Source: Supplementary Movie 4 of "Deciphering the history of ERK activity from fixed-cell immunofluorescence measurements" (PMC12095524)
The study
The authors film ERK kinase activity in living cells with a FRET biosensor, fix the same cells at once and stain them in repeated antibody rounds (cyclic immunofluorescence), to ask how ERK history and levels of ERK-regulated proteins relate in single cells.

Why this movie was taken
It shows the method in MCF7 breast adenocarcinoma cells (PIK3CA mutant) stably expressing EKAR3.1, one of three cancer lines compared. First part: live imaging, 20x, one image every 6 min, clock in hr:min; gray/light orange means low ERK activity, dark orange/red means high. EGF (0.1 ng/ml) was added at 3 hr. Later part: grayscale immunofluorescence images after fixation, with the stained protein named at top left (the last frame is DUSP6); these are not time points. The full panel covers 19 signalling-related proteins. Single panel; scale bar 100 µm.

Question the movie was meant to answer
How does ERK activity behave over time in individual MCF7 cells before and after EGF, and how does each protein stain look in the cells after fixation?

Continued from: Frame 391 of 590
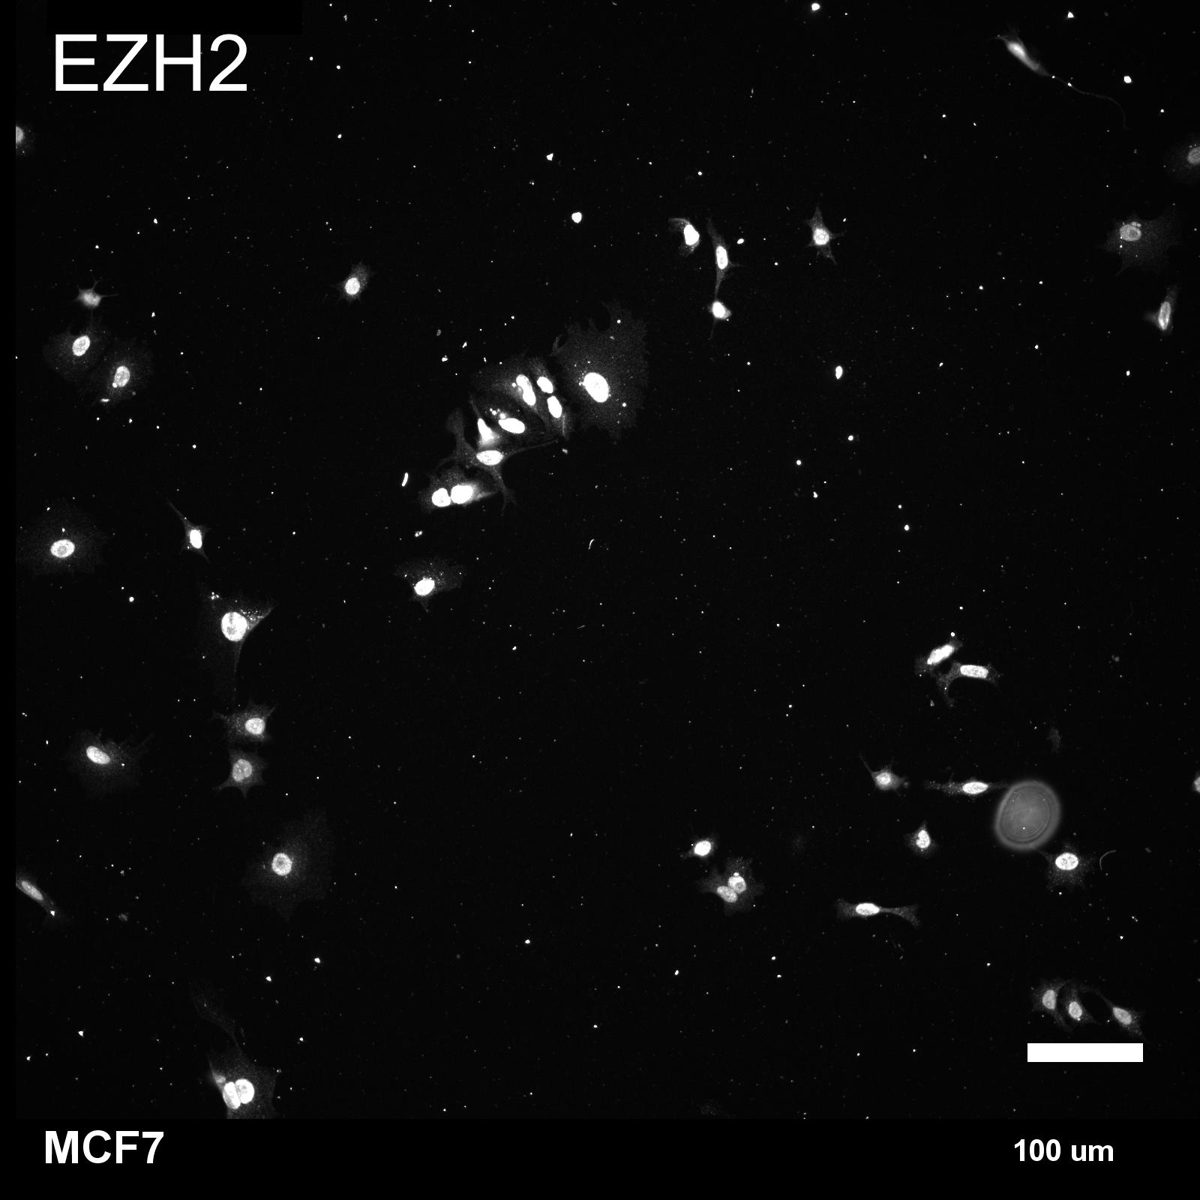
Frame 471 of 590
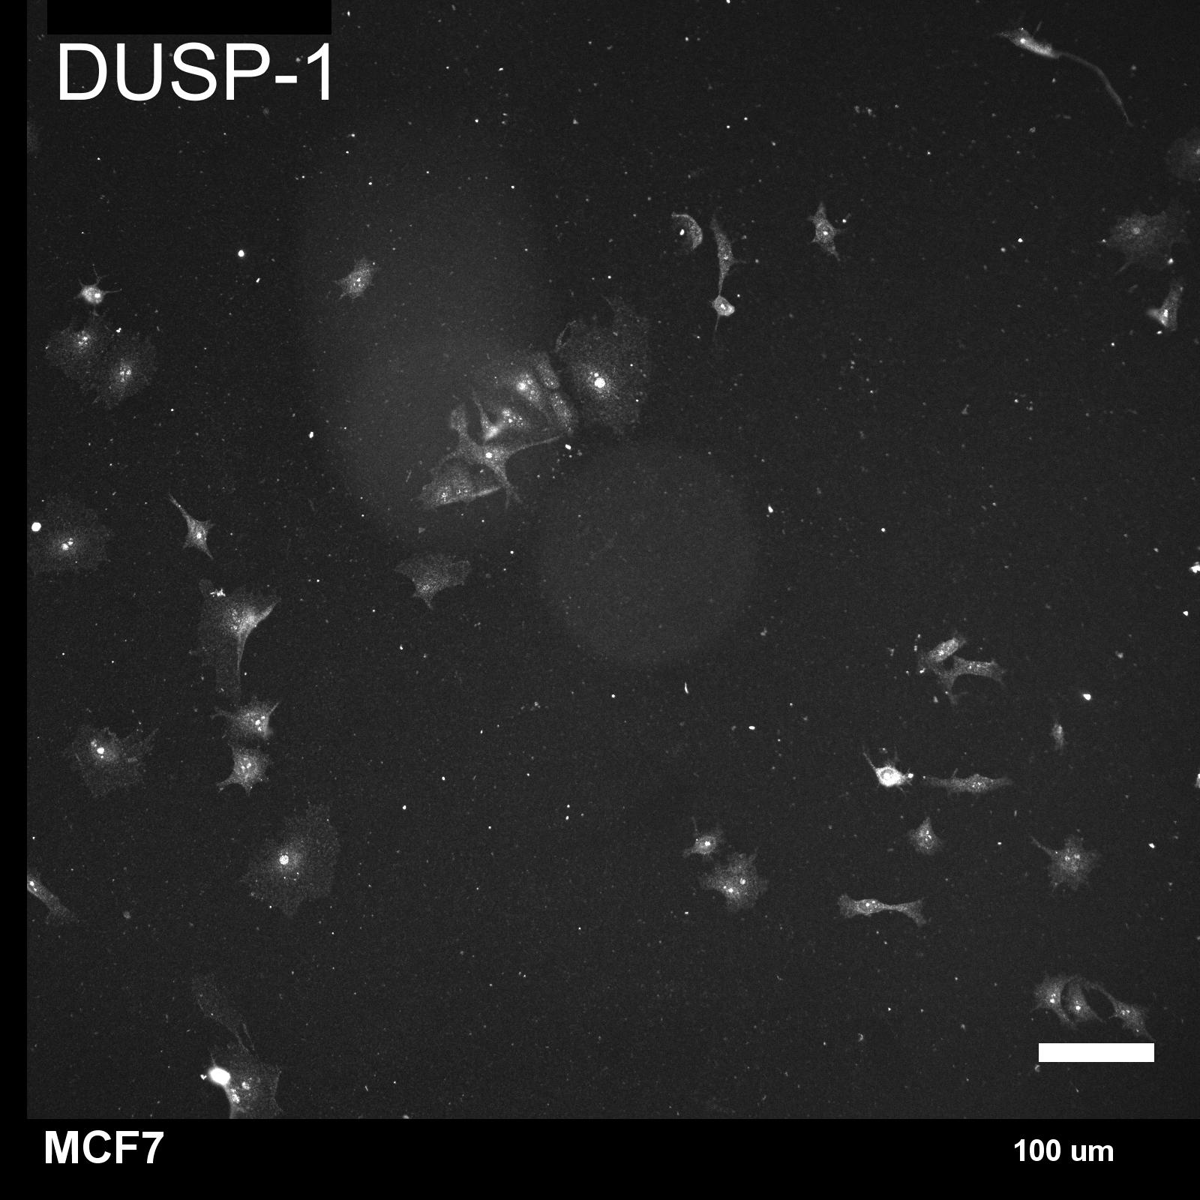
The fixed MCF7 cells divide sharply by cell-cycle state: about a dozen nuclei hold intense phosphorylated Rb, while most are near background. CDK4/6 and CDK2 add these phosphates as cells commit to division, and ERK can promote this through cyclin D1. Both nuclei of the touching right-hand pair are strong despite their unequal pc-Fos, so commitment probably outlasts ERK pulses. Adjacent nuclei at the cluster's lower end differ in pRb though both are EZH2-rich, and the Fra-1-rich spread cell is pRb-poor, so EZH2 is not simply a readout of current cycling, as I suggested.

Total c-Fos is mainly cytoplasmic, unlike nuclear pc-Fos; phosphorylation may favour nuclear retention, but antibody specificity could also differ. pEGFR forms puncta around nuclei, consistent with internalised receptor in endosomes.

DUSP-1, an ERK-induced nuclear MAPK phosphatase, is weak except for bright intranuclear spots, several matching EZH2-poor, probably nucleolar gaps. Such spots could be off-target binding, so they are weak evidence of feedback.

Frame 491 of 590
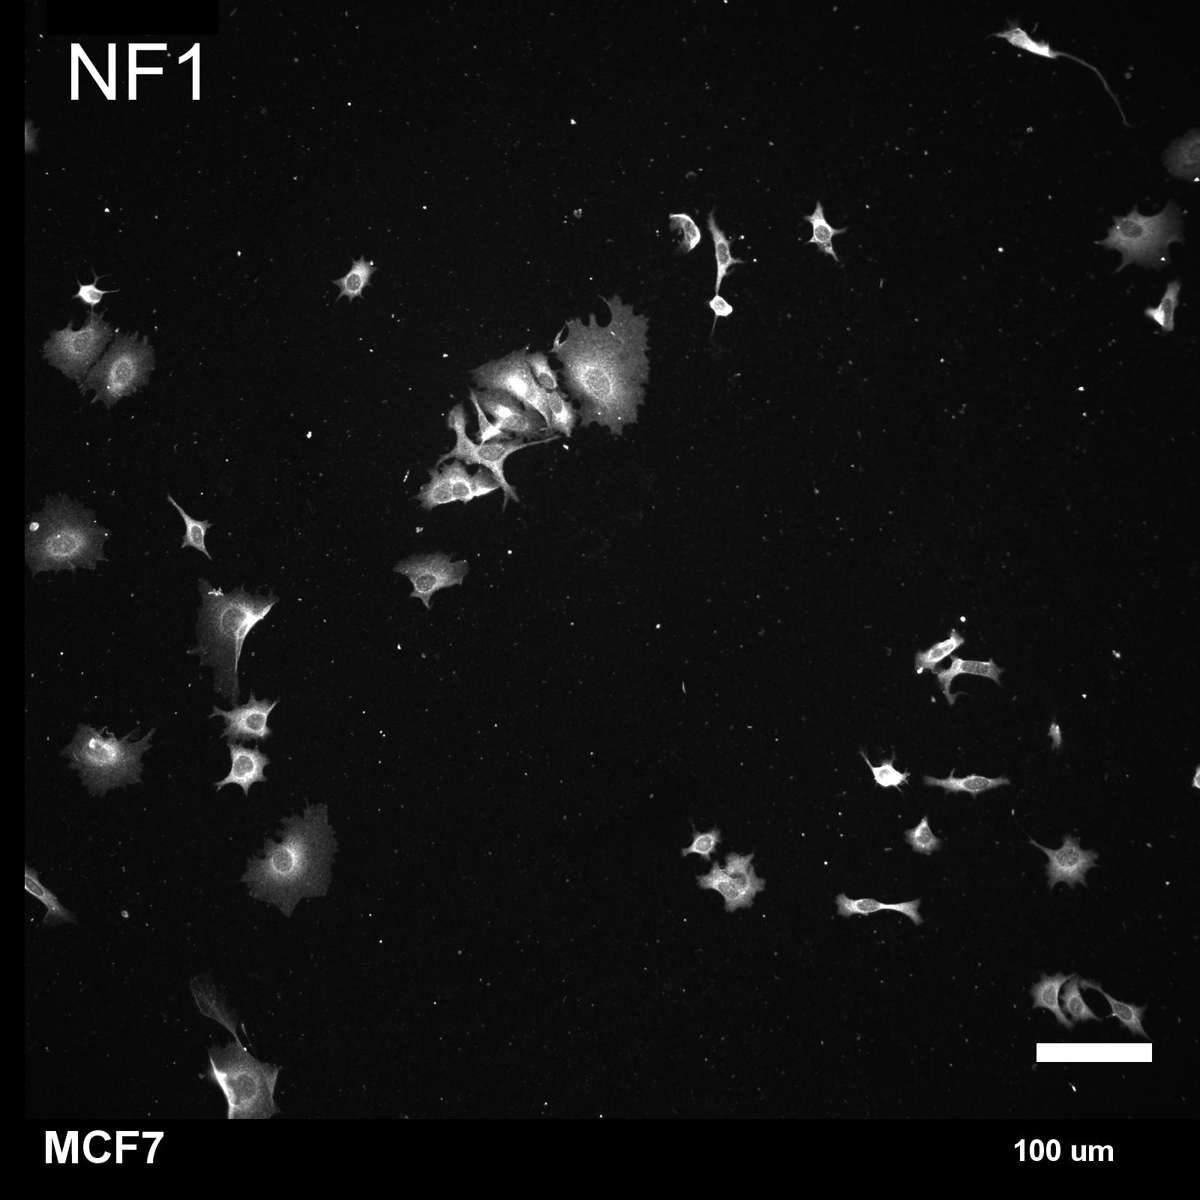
The fixed MCF7 cells keep NF1 (neurofibromin) mainly in the cytoplasm, where a RAS inactivator is expected: it speeds GTP hydrolysis on RAS, restraining the pathway upstream of RAF, MEK and ERK. Many nuclei are darker than their surroundings and outlined by a bright rim, probably endoplasmic reticulum or dense perinuclear cytoplasm. No sharp plasma-membrane enrichment is visible, although in other cells SPRED proteins recruit NF1 there to act on RAS.

Nearly every attached cell contains NF1, which suggests a standing brake rather than a pulse-induced product. Compact cells look brighter than spread ones, and the large left cell's thick wedge stands out again as with GSK3β, so thickness probably explains much of the variation. NF1 amount therefore offers no obvious account of unequal ERK activity, and the stain cannot show its GAP activity.

Most of DUSP-1's intranuclear spots do not recur here, arguing against general autofluorescence, though off-target DUSP-1 antibody binding remains possible.

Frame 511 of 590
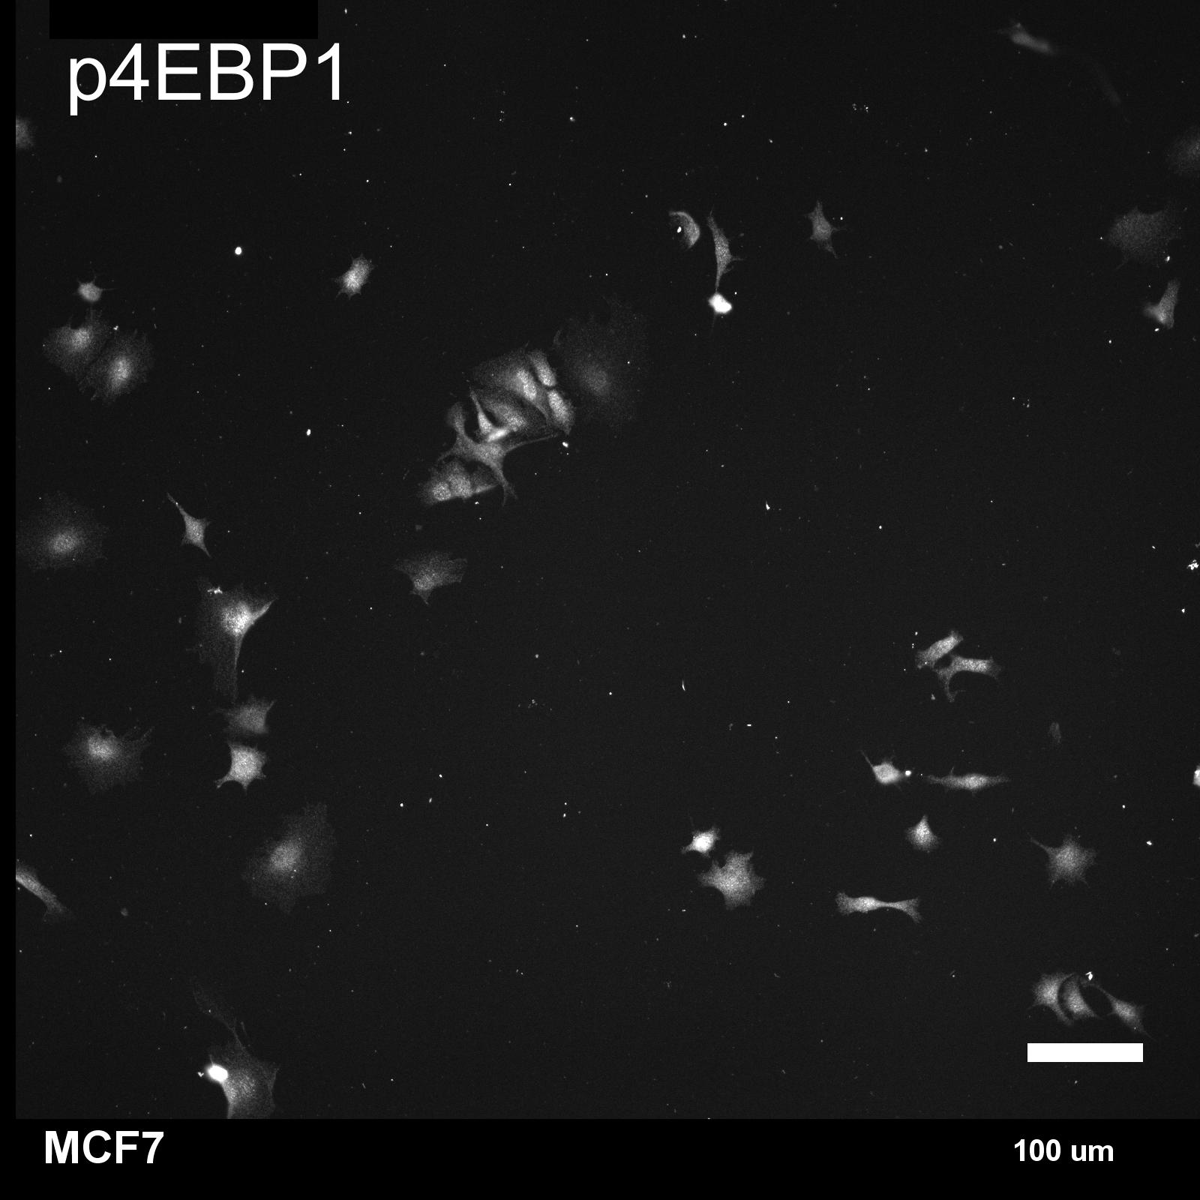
The fixed MCF7 cells carry phosphorylated 4E-BP1 through both cytoplasm and nucleus, filling many nuclei that were dark for NF1. mTORC1 phosphorylates 4E-BP1, which releases eIF4E and permits cap-dependent translation; PI3K-AKT and ERK-RSK both feed mTORC1, so this stain sits where the two arms converge.

Levels differ even though all cells share the PIK3CA mutation. On the left, two stacked neighbours with similar NF1 split, the lower clearly brighter, which thickness alone does not readily explain. The Fra-1-rich spread cell right of the cluster nearly vanishes, while several cluster nuclei beside it stay bright. Because that cell is also pRb-poor, it may be in a low-growth state, although its thinness and this weak, noisy stain also lower the reading.

The brightest cell is a compact one at the lower end of a short chain above the cluster. CDK1 can raise p4EBP1 in mitosis, but its Hoechst nucleus is a compact oval rather than condensed chromosomes. It was also intense for pRb, NF1 and Rsk-1, so thickness, perhaps with a real growth state, is more likely.

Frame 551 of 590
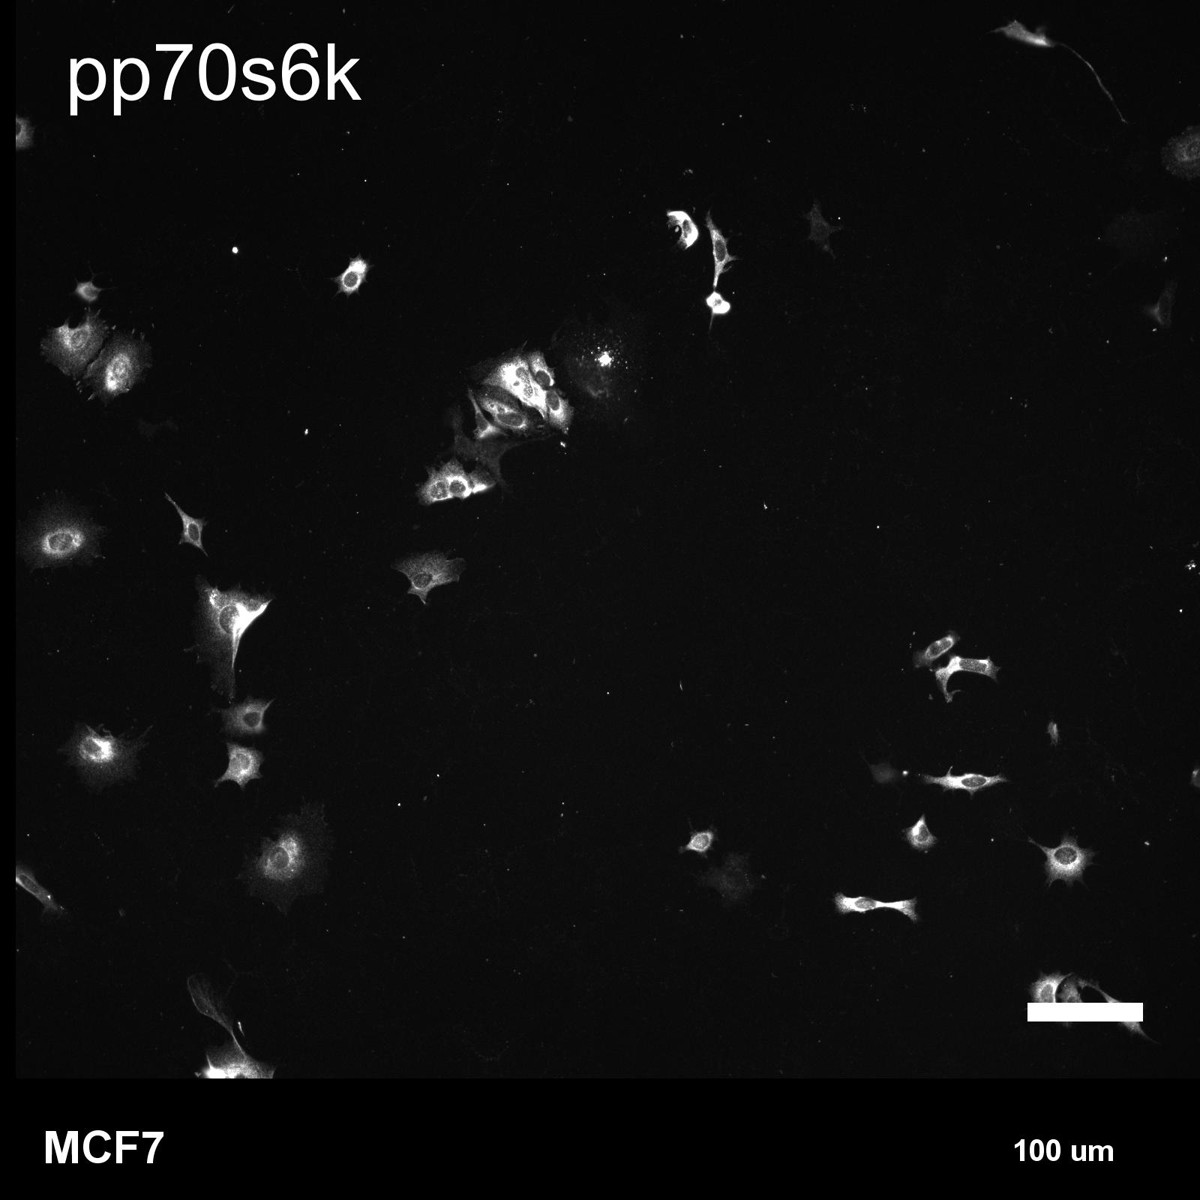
The fixed MCF7 cells hold phosphorylated p70S6K mostly in cytoplasm around darker nuclei, and they divide sharply. The star-shaped lower-centre outline nearly vanishes although it was clearly stained for p4EBP1, as do several upper-right cells and one beside the strongly stained spindle cell. mTORC1 targets both proteins, so its activity alone cannot explain this split. Differences in S6K abundance or phosphatases could; MCF7 cells amplify and overexpress the S6K1 gene (PMC2496917), perhaps unevenly. The Fra-1-rich spread cell is also weak apart from central granules, possibly vesicles or off-target binding.

E-cadherin, the epithelial adhesion protein, lines several contacts inside the central cluster, so some junctions persist there. The border with the spread cell shows no such continuous line, only gaps crossed by short bridges, and isolated cells carry E-cadherin over their surfaces instead. It stains the spread cell and star-shaped outline well, so thinness or cell loss does not explain their missing pp70S6K. An E-cadherin step across the star-shaped outline favours two apposed cells, though not decisively.

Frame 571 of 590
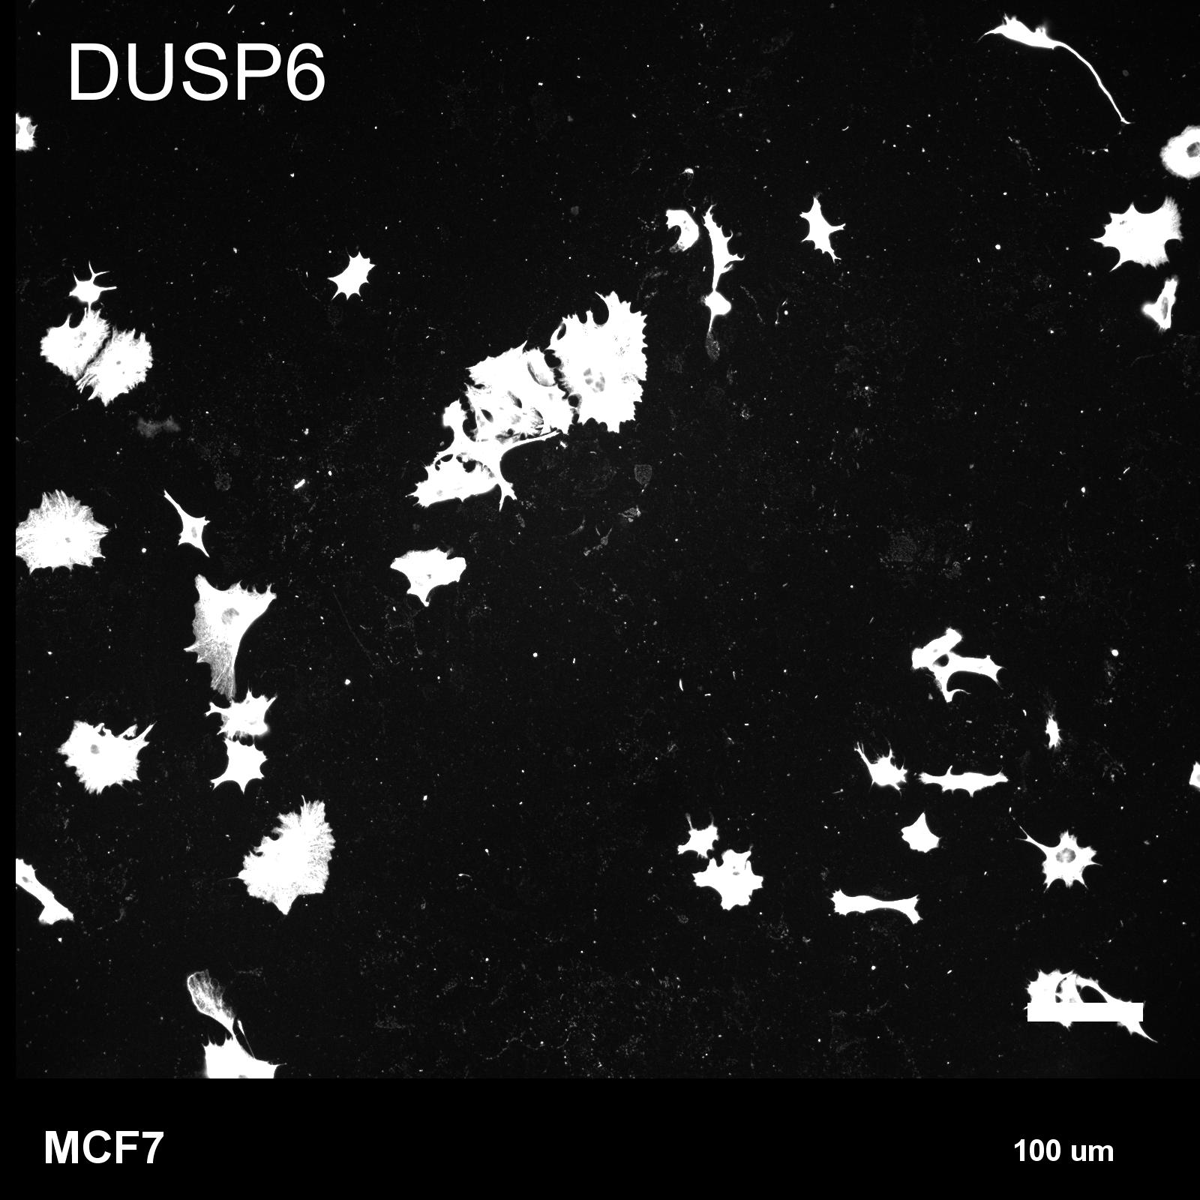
The fixed MCF7 cells nearly all carry DUSP6, a phosphatase that ERK induces and that mainly dephosphorylates ERK in the cytoplasm, closing a negative feedback loop. Cells that almost vanished for pp70S6K, including the star-shaped outline, the Fra-1-rich spread cell and a branching cell in the central cluster, are now intense, confirming that they are present and that their pp70S6K loss is not cell loss. One faint left-hand body stays dim in both stains and is probably a remnant.

Nuclear exclusion is incomplete: the large left cell and a process-bearing lower-right cell have dimmer nuclei, whereas the spread cell's nucleus shows only small, probably nucleolar gaps. Fibre-like streaks in the large cell's tail could reflect cytoskeletal association or nonspecific binding.

Narrow gaps crossed by cell bridges separate the spread cell from the cluster, so that contact is discontinuous. Display saturation hides most differences in DUSP6 amount, so feedback strength cannot be ranked here against ERK history.

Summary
In MCF7 cells, EGF signals through EGFR, RAS, RAF and MEK to ERK, which EKAR3.1 reports mainly in nuclei. Before EGF, activity was unequal but mostly stable, with a few local, spontaneous rises. At the 3:00 image, cells across the field rose within one 6-min interval, in a graded way that largely kept their earlier ranking. The average peaked at about 3:06 and faded at once, losing half of its transient part by about 4:00 and levelling off near 5:40 slightly above baseline, probably through receptor internalisation, ligand depletion and negative feedback. Single cells differed: most passed their halfway point between 3:24 and 5:20. From about 7:00 to 18:54, cells followed individual programmes: some pulsed, some stayed active for hours, a few divided or rounded up, and much of the large lower island stayed weak.

After fixation, most reporter-positive cells were gone, and about thirty of nearly fifty remaining nuclei had no reporter-positive live counterpart. Egr-1, Fra-1, c-Jun, c-MYC, pc-Fos, EZH2 and pRb were mainly nuclear. Rsk-1, NF1 and pp70S6K were mainly cytoplasmic, while pERK, FOXO1, GSK3β and p4EBP1 were spread more broadly. E-cadherin marked some contacts, and DUSP6 filled nearly every cell.

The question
The movie answers partly. ERK behaviour is clear: unequal baseline (frames 1–29), synchronous EGF response (31), adaptation (32 to about 65), then asynchronous pulses or sustained activity (71 to just before 191). There is no untreated control, but the plate was also moved at 13:00 without a surge, so movement alone does not explain the 3:00 response; spontaneous later dynamics cannot be separated from EGF. Stain location is also clear for most proteins (211–571), and Egr-1, pc-Fos and pRb differ strongly between cells. Amounts are less certain: display scaling varies, DUSP6 and EZH2 saturate, cell thickness contributes, and at least one cell washed off between stains. How ERK history relates to stain stays open, because only about sixteen nuclei can be matched by position. In these, late ERK activity does not predict Egr-1; it rises with Fra-1, but that trend is too weak to trust among nineteen stains.

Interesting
1. Neighbours rose together without new EGF, while much of the large lower island stayed weak. Local ligand release and crowding could act in opposite directions; inherited state or sensor differences could mimic both. The pattern is clear, the cause uncertain. Test with EGFR-blocking antibody or metalloprotease inhibitor, varied plating density and a non-phosphorylatable sensor.

2. The spread cell right of the central cluster was rich in Fra-1 but poor in Egr-1 and pc-Fos, with weak pERK and pRb; a spindle cell had intense Egr-1 but little Fra-1. Fra-1 may record older ERK activity and Egr-1 recent activity. The large left cell, steadily active for hours, was rich in both, as expected, but the spread cell had no EKAR3.1 record and another Egr-1-rich central cell showed no clear late pulse. Low confidence. Test by fixing cells at intervals after optogenetic ERK pulses or MEK inhibition.

3. The star-shaped outline and several other cells nearly lost pp70S6K, although p4EBP1 was clear in the star-shaped outline and DUSP6 showed these cells present. S6K abundance or phosphatases may separate mTORC1 outputs. Low to moderate confidence, as late staining rounds may lose epitopes. Test with total S6K, RPS6KB1 DNA FISH, rapamycin and reversed staining order.

